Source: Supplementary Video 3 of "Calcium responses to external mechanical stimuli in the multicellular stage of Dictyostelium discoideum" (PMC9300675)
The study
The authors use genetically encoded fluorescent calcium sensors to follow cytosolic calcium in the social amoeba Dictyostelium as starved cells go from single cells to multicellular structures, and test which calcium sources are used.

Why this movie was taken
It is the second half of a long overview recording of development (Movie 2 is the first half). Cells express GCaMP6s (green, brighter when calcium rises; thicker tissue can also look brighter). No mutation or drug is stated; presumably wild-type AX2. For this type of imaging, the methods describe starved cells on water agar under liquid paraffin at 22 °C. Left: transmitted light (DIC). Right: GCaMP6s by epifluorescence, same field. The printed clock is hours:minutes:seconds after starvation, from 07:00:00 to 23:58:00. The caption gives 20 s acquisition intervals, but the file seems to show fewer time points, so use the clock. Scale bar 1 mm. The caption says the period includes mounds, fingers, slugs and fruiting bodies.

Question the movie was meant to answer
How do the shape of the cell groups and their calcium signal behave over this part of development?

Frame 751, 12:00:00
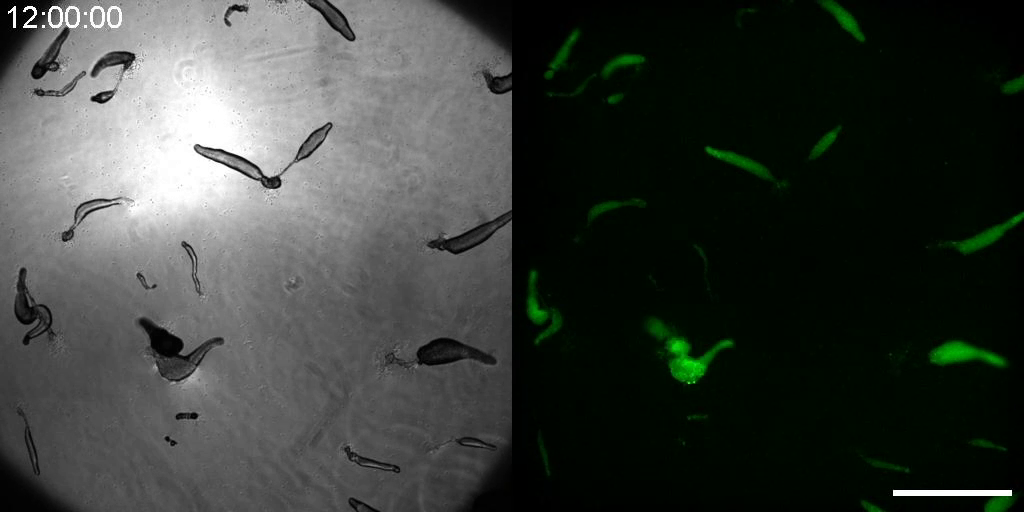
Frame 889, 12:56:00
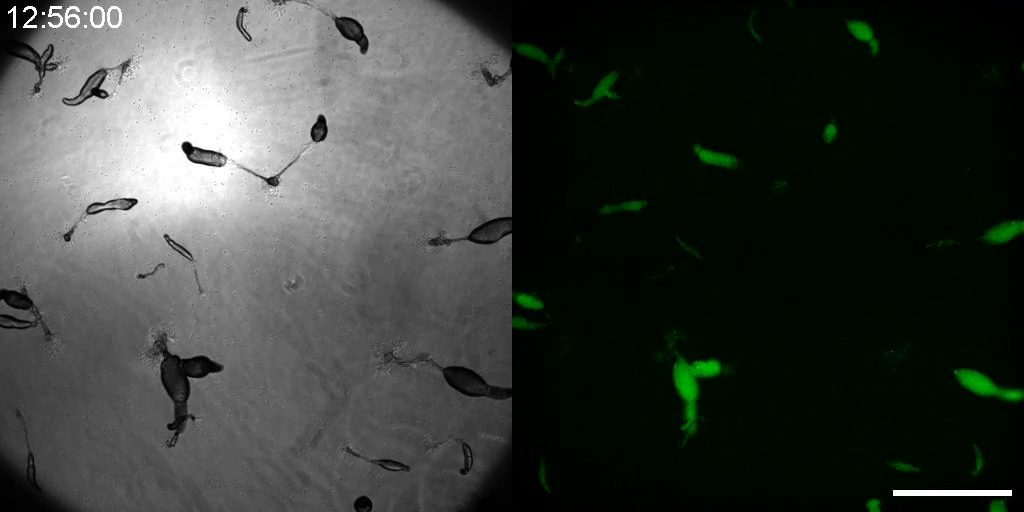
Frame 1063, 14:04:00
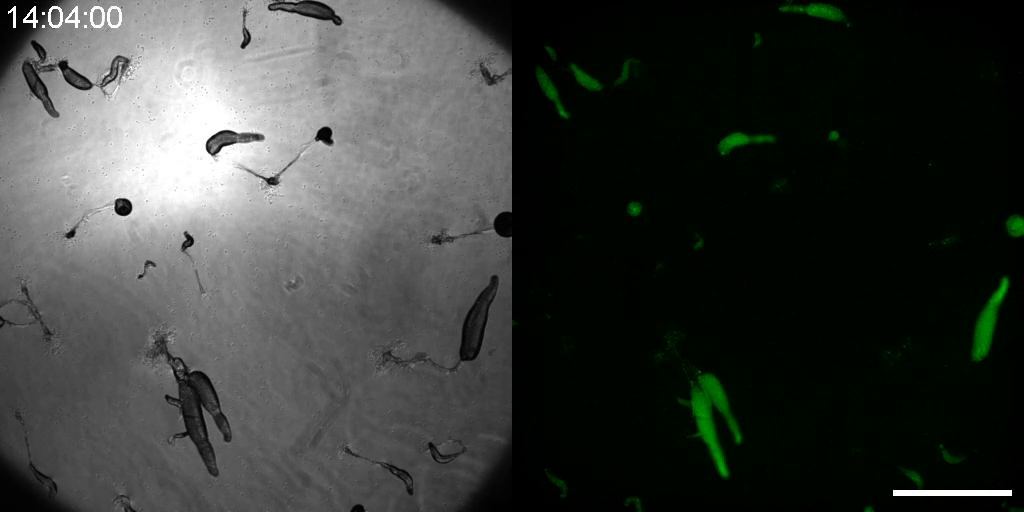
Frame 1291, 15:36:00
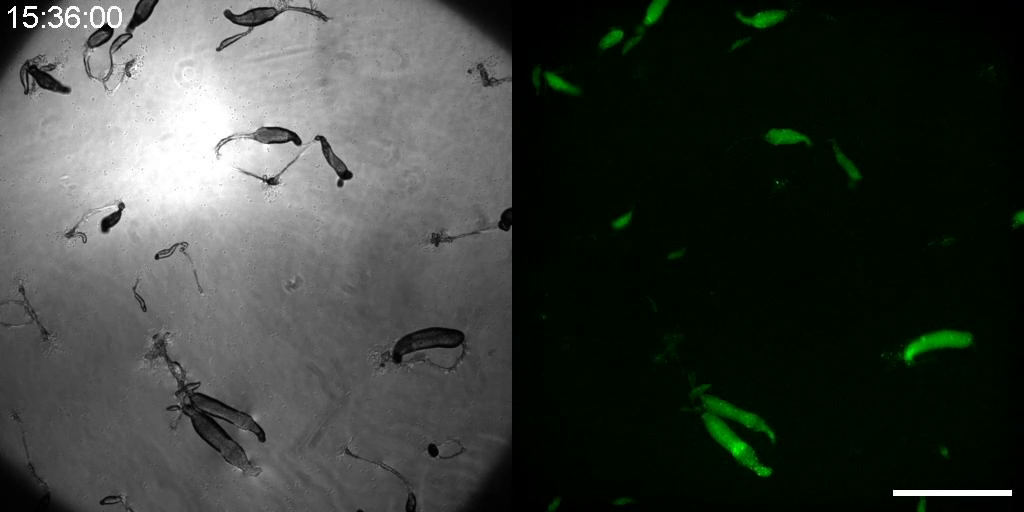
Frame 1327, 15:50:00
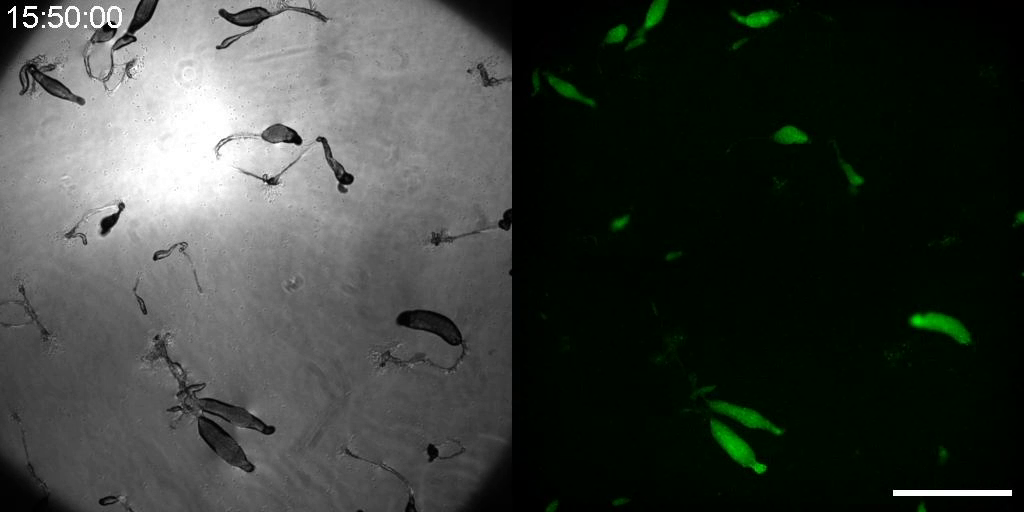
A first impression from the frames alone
Brief slug-scale calcium rises coincide with an abrupt, lasting flattening or paling of the same body. Seen: at least nine times GCaMP6s rises across much of a body in the same 2 min step in which its outline widens and its dark rim turns pale or granular. The signal recovers mostly within 2 min while the new shape stays, so focus or thickness cannot be the main cause. Established: pressure raises calcium in slugs (PMC11274586). Inference: the slug senses a sudden mechanical event such as toppling, surface contact or being pulled flat. The paling could also be a water film abruptly wetting a body that stood in the paraffin, since loss of a curved oil interface would remove the dark rim; the trigger would then be capillary stretch. A calcium rise that makes the body relax or spread is the alternative.

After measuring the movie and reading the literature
Slug calcium flashes when body touches agar
When part of a slime-mould slug suddenly turns pale and settles against the gel beneath it, calcium in that part flashes up for a minute or two while the pale look stays, which is the contact response the source paper already shows in its Figure 2.

Two tests the claim needs could not be run: the movies have no side view to show contact, and even 20 s sampling does not order shape change and calcium. A calcium-insensitive label is also missing.

What is seen is clear. From noon to 16:36 on the movie clock, segments of slugs and finger-like bodies turned from dark-rimmed to pale between two snapshots, and the same segments flashed green. In 11 of 12 such flashes the calcium zone brightened in transmitted light and stayed bright, above the 95th percentile of 400 quiet body positions; the small slug at 13:44 did not. In the 11 flashes measured at their core, brightness rose 1.6-3.2 times and mostly returned by the next snapshot. Summed green rose at least 1.5 times in 10 of these, so focus alone is not enough. Lasting widening is less consistent than paling. The coincidence is also not obligatory: three clear palings had little or no flash, perhaps missed by two-minute sampling, and 6 of 7 earlier tip flashes had no abrupt optical change. The events were selected from a green-only detector list, not scored blind.

Close-up movies repeat it in 2 of 2 testable cases. In Movie 11 a mid-body segment widens, pales and alone lights up in one 20 s step; green fades over a couple of minutes while the pale shape remains. In Movie 10 the tip pales and flashes together, then the wave runs into tissue that does not pale. Movie 13 gives a useful contrast: a micropipette raises green about twentyfold, yet the rim stays dark. Calcium therefore need not make a slug pale or spread, though that is one movie.

The best explanation is sudden contact with the wet agar, sensed mechanically. The authors already say this. Their Results link bursts to touching the agar, Figure 2c-f marks contact before each peak and shows the same paling, and the Discussion mentions collapsed slugs. Figure 3 shows that imposed touch is enough, and Supplementary Figure 6 shows a weak, late response without iplA. The finding is real, its main interpretation is right, and it is in the source paper.

What remains is narrow. Slugs sat in paraffin, and the halos look like a meniscus, so the agar's water film may pull a segment flat. That is inference, and the palings without a flash limit it. Separate bodies flashing in the same snapshot at 14:38 and 15:22 hint at shared disturbance; background shift was high at 3 of 9 event times. Side-view imaging at one second, with and without oil, would settle both.

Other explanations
1. Calcium first, making tissue relax and spread: about 3%. For: order unresolved at 20 s. Against: in Movie 13 a twentyfold green rise leaves the dark rim and shape in place (DIC step only when the pipette arrives, 14.4, then 3-6 as before); 6 of 7 tip flashes in Movie 3 have no abrupt DIC change; in Movie 10 the wave enters tissue that does not pale. One pipette movie, so not decisive.
2. Optical artefact of flattening or focus as main cause: about 2%. For: the optical state does change, and no calcium-insensitive control exists. Against: green returns while the paling stays; summed green rises 1.5-3.6x in 10 of 11; the three clear palings with little green change show that paling alone does not make a flash.
3. Chance coincidence with spontaneous or cAMP-driven bursts: about 3%. For: the paper's Supplementary Fig. 3 shows irregular bursts with no contact marked, and tip flashes here lack paling. Against: 11 of 12 against a 5% control rate; no cAMP change after rod pressure in the paper.
4. A shared jolt as an upstream trigger of some events: about 10%, compatible with the main account. For: two separate bodies flash together at f1146 and at f1256; background shift was high at f1146, f1301 and f1376 (1.3, 2.6, 1.95 px; 95th percentile 1.18), 3 of 9 times tested, and moderate at f1341 (0.68). Against: low at f751, f1211, f1256, f1321 and f1441 (0.11-0.25).

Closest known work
PMC9300675 (the source; opened, text and figures): the same event, sensor and oil-on-agar preparation, at 20 s and higher magnification. Left as new: only a count in one 17 h field (11 of 12 flashes with paling) and an untested wetting idea.
PMC11274586 (opened, passages): a review by citation of the same result, with agar-sheet pressure on a slug; no flattening observation in the passages read.
PMC3919814 (not opened; abstract opening seen): shear-flow mechanosensing by single cells.
Four searches found no paper on capillary wetting as a slug stimulus.

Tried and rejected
- First DIC step detector: 437 brightening and 950 darkening hits, dominated by motion; replaced.
- Focus or thickness as main cause: rejected by summed green and recovery.
- Calcium causing the paling: Movie 13 and the tip flashes speak against it.
- General stage jolt: background shift low at 5 of 9 event times, moderate at one, high at 3; not fully rejected.
- Movie 7 as an iplA-null test: no slugs by its end.
- Extending the claim to all slug flashes: rejected, 6 of 7 tip flashes lack an abrupt DIC change.

